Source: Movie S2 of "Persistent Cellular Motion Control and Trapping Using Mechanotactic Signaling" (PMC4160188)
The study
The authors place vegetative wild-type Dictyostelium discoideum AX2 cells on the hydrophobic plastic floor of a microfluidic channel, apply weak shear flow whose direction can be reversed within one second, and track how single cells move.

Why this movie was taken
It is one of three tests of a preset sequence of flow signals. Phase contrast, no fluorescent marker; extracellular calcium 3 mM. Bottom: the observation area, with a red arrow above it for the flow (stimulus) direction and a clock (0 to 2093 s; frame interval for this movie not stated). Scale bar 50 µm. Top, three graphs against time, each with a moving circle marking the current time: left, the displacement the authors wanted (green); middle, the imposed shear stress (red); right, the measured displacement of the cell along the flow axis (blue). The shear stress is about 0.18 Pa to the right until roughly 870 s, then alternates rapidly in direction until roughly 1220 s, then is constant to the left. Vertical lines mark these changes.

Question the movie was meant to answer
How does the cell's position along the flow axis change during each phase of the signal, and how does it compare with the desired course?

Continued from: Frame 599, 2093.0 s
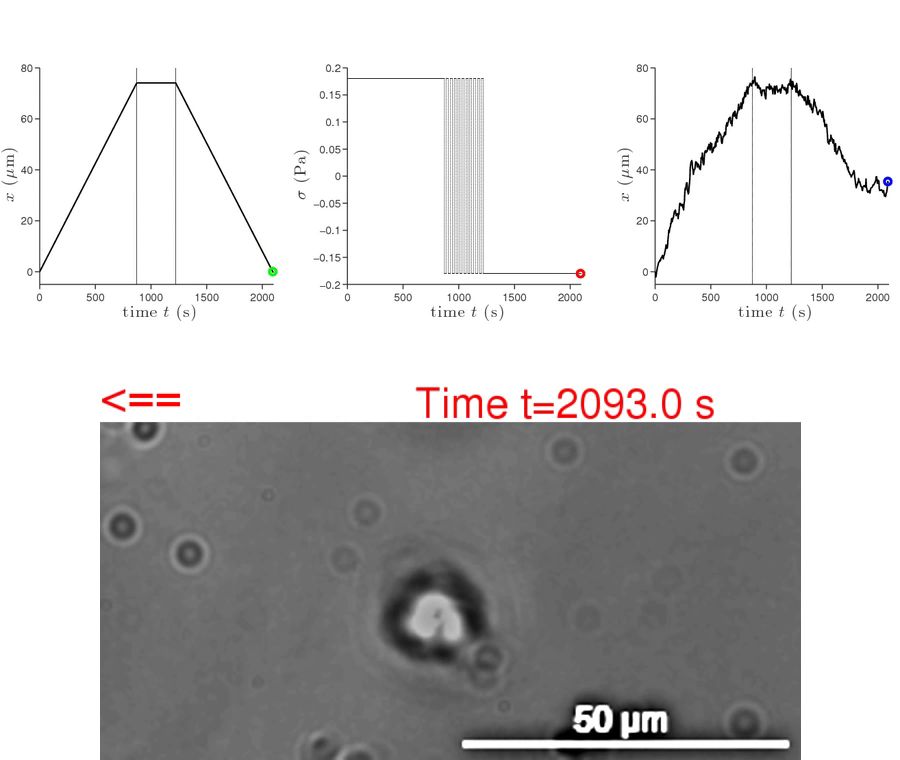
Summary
A vegetative Dictyostelium cell crawls by extending fronts, probably through actin polymerisation, and drawing in its rear, probably through myosin II contraction against adhesions. Shear biases where fronts arise or persist but does not dictate them: the cell also tries oblique, sideways and occasionally upstream fronts (500–507 s), and many fail. In other work vegetative cells lack the suppression of rear and side pseudopods seen in starved ones (PMC7877599), which fits. From 0 to 875 s, under rightward shear, it advances stepwise about 75 µm, with fast gains (to 336 s), a stall and slip (497–540 s). From 875 to about 1220 s, under 14 s alternating pushes, it reshapes, rarely extends more than 4 µm and stays in place, as expected if pushes end before polarity consolidates. Steady leftward shear moves the body only after about 60–70 s (by 1281 s), with a distinct front from 1351 s. Brisk return (about 1500–1800 s) then fades to almost none. Drag may assist, but upstream shifts and the absence of swinging under alternating flow argue against simple sliding.

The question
This movie answers the question clearly for this one cell. In the first phase, measured displacement rises to about 75 µm against 74 desired, running ahead by up to about 16 µm (325 s) before converging (763–875 s). In the alternating phase, it stays mostly at 69–76 µm around the 74 plateau. In the last phase, it falls only to about 35 µm by 2093 s, when the target is zero; the lag peaks near 13 µm at 1508 s, shrinks to 7 at 1631 s, returns to 13 at 1785 s and then grows steadily. Outward drive and holding therefore match, and the return is about half complete. The two companion tests (Movies S1 and S3, four more cells) agree: those cells move with steady flow, slow to under 1 µm/min when it alternates, and lose most of their response after about 2100 s. Without a no-flow control, the cause remains open.

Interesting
The response fades late in all five cells, and in S3 it fades during rightward flow, so elapsed time or repeated reversal, rather than flow direction, may weaken guidance or grip. Here the cell still extends after 1800 s, but its few long extensions often point sideways and earn little. Confidence in the fading is moderate, in its cause low. Longer constant-flow and no-flow runs would separate adaptation from simple decline.

Front length does not predict ground gained: long fronts failed at 276–287, 1400–1414 and 2061–2072 s, but the 1550 s extension gave the largest return step, and a short front gave a fast one at 630–640 s. Among extensions over 4 µm, length and gain were unrelated. Grip is the likelier determinant; confidence is moderate. Interference reflection imaging with an actin reporter could test it.

The cell drifts about 4 µm sideways on the way out and about 9 µm, toward the same flank, afterwards. Sideways drift without a matching flow component suggests spontaneous persistence; confidence in the drift is high, in its cause low. The cell also often makes new fronts as old ones shrink (161, 1991.5 s), suggesting competition. Confidence is moderate to low; activating one front optogenetically could test it.

